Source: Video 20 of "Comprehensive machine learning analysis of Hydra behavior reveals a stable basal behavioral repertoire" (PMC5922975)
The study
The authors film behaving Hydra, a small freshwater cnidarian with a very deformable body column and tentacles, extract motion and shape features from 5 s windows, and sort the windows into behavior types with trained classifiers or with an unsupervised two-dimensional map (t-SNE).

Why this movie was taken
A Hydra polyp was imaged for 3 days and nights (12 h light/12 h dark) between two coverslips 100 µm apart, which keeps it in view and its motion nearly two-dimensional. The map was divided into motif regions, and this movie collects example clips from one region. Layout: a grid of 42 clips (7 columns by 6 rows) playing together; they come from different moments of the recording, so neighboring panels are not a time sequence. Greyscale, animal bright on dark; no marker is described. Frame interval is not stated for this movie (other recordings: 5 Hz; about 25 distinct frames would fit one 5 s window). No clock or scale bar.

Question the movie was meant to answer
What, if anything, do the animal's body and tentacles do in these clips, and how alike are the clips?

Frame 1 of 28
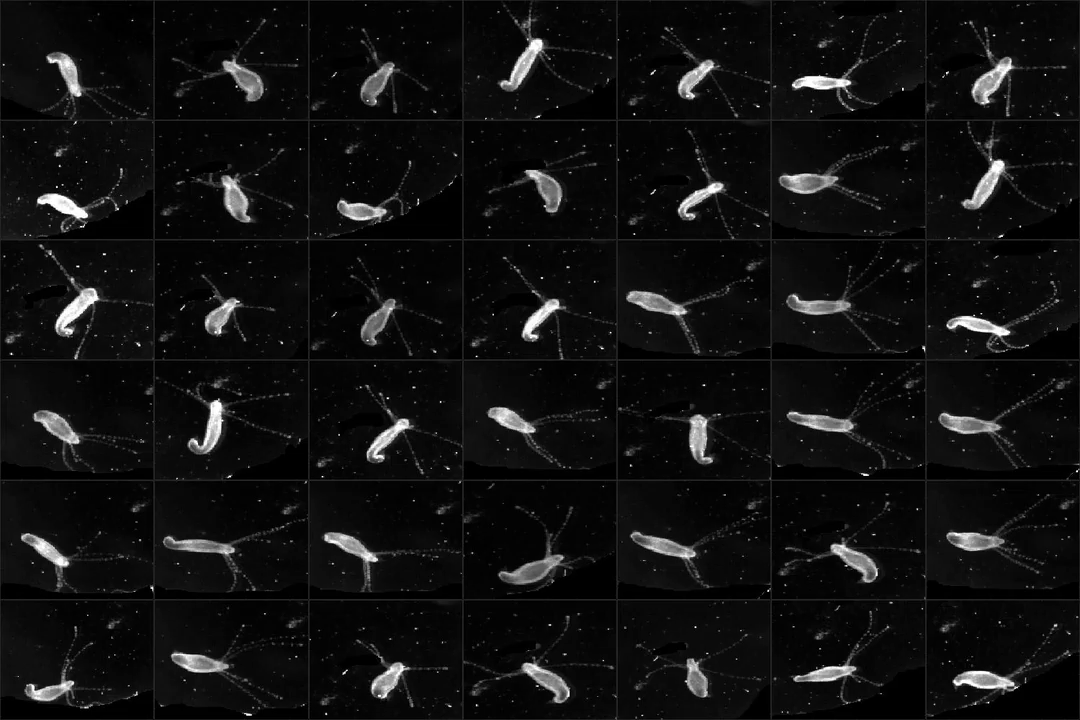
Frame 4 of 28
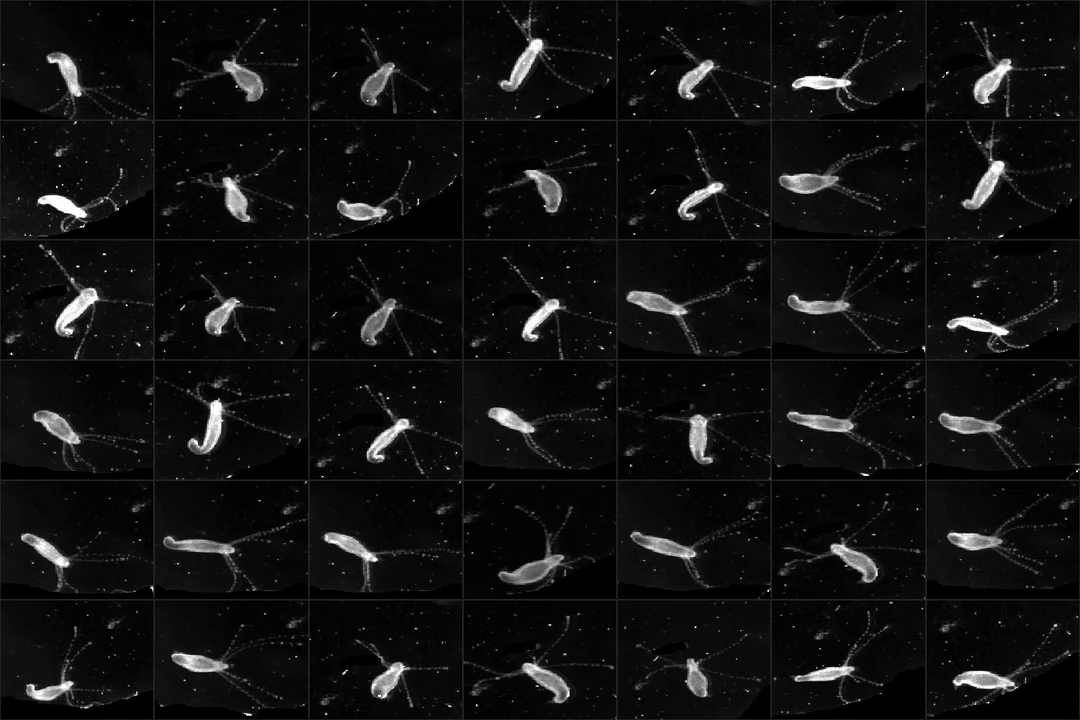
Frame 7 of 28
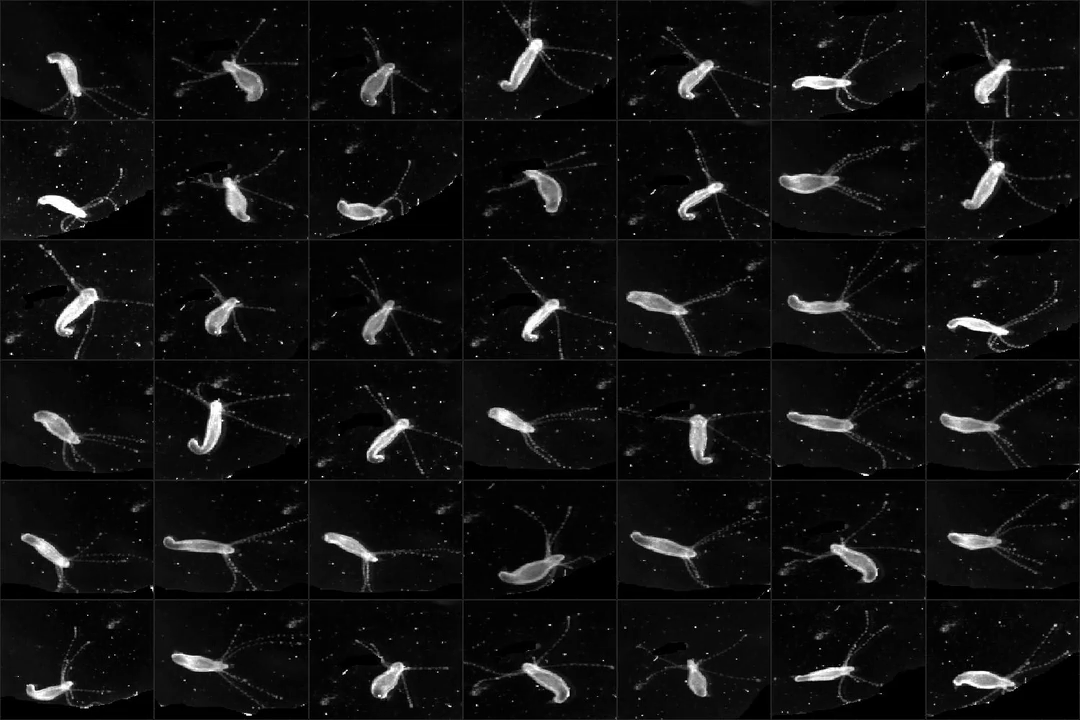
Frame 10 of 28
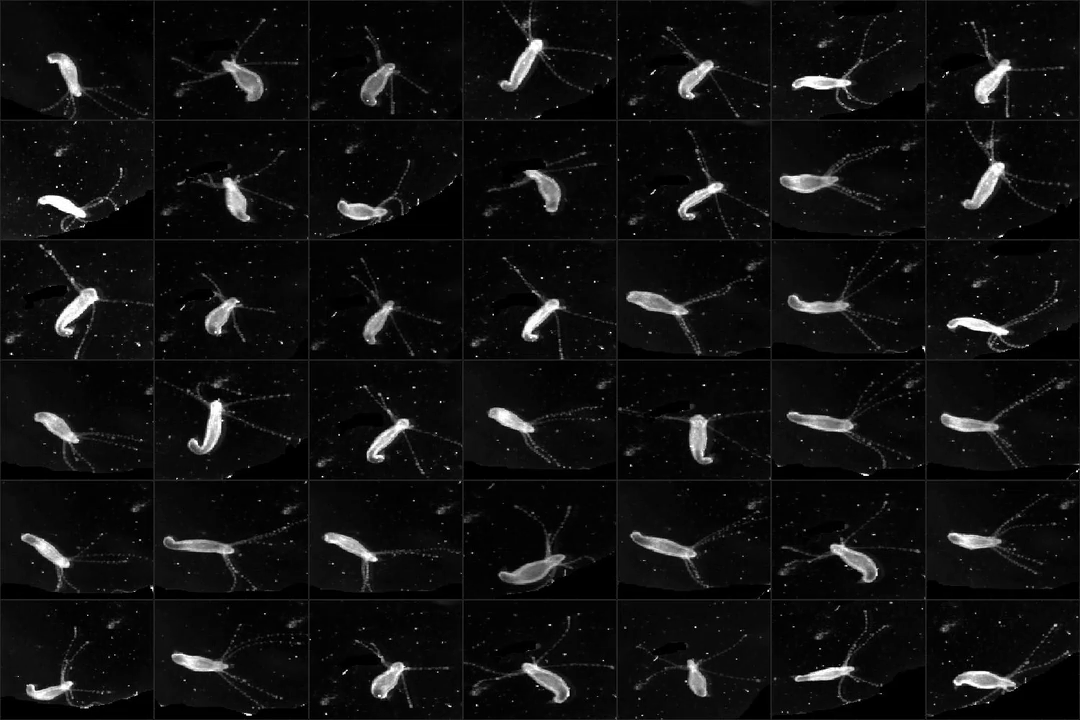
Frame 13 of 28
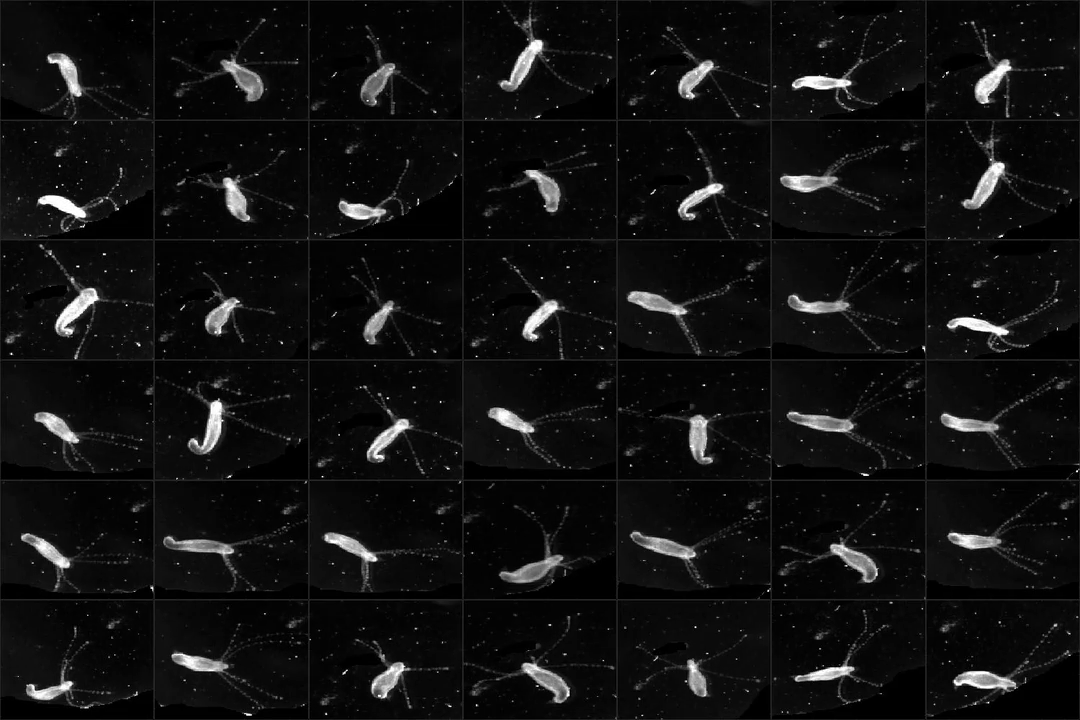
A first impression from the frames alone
A stereotyped girth-only squeeze: the column narrows rapidly at constant length, loses apparent volume and stays narrow, probably egestion. Seen: the mid-column narrows, outline area falls by about 10-27% by my earlier estimates, length barely changes and the tentacles stay extended. Each squeeze takes about four to seven frames, around 1 s if 5 Hz, and no column refills by frame 25. Established: a closed fluid-filled tube squeezed around its girth should lengthen, and longitudinal contraction should shorten it. Neither happens, so I infer that ring-wise endodermal muscle, or wall recoil, empties the gut through an opened mouth. The same form recurs with different headings and different starting plumpness. That makes it a discrete whole-body act rather than drift, and one easily overlooked by eye because the posture hardly changes. No ejected material or open mouth is seen.

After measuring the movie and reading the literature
Hydra squeezes its gut empty: already reported
In about 20 of these 42 clips of one Hydra, the body narrows in about a second without getting shorter and stays narrow, which is the gut-emptying squeeze (egestion) that the source paper itself says this movie shows.

The animal does what the reader described. In 21 of 42 clips, 20 after dropping one with faulty segmentation, the body column narrows by about 15% while its length changes by only 1.5%, and the outline loses 10-27% of its area. The count hardly depends on threshold. Where the whole event is visible, in 12 clips, narrowing takes about 4-9 frames, near 1.3 s at the likely 5 Hz, and no column refills before its clip ends. About eight clips start mid-event, and three of the 20 fall slowly, so the sharpness is not uniform. The same measure finds 0 of 42 in the silent, initial-contraction and hypostome movies. It finds 1 and 5 in two others, a marginal case and re-elongating balls.

The outflow itself is untested. The mouth and any jet are not resolved, debris gave no flow signal, and depth was not imaged. What can be tested favors lost volume. Eight lengthwise contractions in the same movie shorten by about 29% yet keep their outline area; a body free to thicken would have lost 14-21%. I infer that the coverslips hold thickness nearly fixed, so outline area tracks volume. One contraction loses 5.6% at the lowest threshold, so this holds only approximately. Column brightness falls less than area, which fits tissue staying and dim gut fluid leaving. The tentacles do not take up a detectable share: visible width changes by a factor of 0.99 in 20 squeezes and 1.02 in 11 quiet clips, although a small transfer would be missed. Ring muscle and elastic recoil cannot be told apart.

The explanation, egestion, is the source paper's own. It labels Video 20 as examples from the egestion region and describes a fast radial contraction that empties the body cavity within about 1 s and is hard to see by eye. Figure 5d plots width over 72 h with detected events, and Figure 5e shows them concentrated in this region. The paper credits the behavior to earlier work that I could not open. Later papers link egestion to an endodermal circuit and endodermal nerve cells to mouth opening.

What is left is small: area against length is not plotted, and the passages I read do not mention that 8 of the 42 example clips are contractions and 13 are quiet or marginal. The observation is right, the interpretation is right as far as it can be tested, and it is already the headline of Figure 5.

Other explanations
1. Lost width reappears as thickness: about 5%. For: no depth view. Against: area is conserved in 8 of 8 contractions at the main threshold. Deciding test, volumetric imaging, cannot be run.
2. Fluid moves into the hollow tentacles: about 2%. For: small sideways tentacle shifts in several clips. Against: no widening or lengthening in 20 squeezes compared with 11 quiet clips. Limit: tentacles are only a few blurred pixels wide, and single-clip width ratios scatter from 0.83 to 1.21, so a small transfer would be missed.
3. Focus, brightness or threshold artefact: under 1%. Against: three thresholds agree and silent clips give 0/42.
4. Ordinary elongation: under 1% overall. Median length change -1.5%; it may contribute in r6c2 (+5%).

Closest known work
Nearest: PMC5922975 (source, opened): same movie, act and explanation; it uses width alone. Left as new is only the area-against-length check and the count of clip types.
PMC7452734 (opened, passages): links the RP2 circuit of endodermal cells to egestion, citing Dupre and Yuste 2017; no outline-area measurement in the passages read.
PMC10942621 (opened, passages): equates endodermal en1 nerve cells with RP2, links endodermal ganglion cells to mouth opening and column swelling, and describes slow traveling radial contraction waves during digestion, unlike this fast whole-column act.
PMC10770230 (opened, passages): review listing egestion as a simple behavior, citing the source.
Dupre and Yuste 2017 (tried as PMC5423359, not in the open collection, not opened): credited by the source with observing radial contraction.

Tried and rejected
Debris tracking for an outflow jet: no usable signal, and moving points could not be separated from tentacle beads. Tentacle swelling: none in overlays or in width and length ratios. Duplicate clips: none found, best cross-clip correlation 0.952 against 0.999 for neighboring frames. Contraction onset as a region signature: not exclusive, Video 18 onsets span frames 3-17.

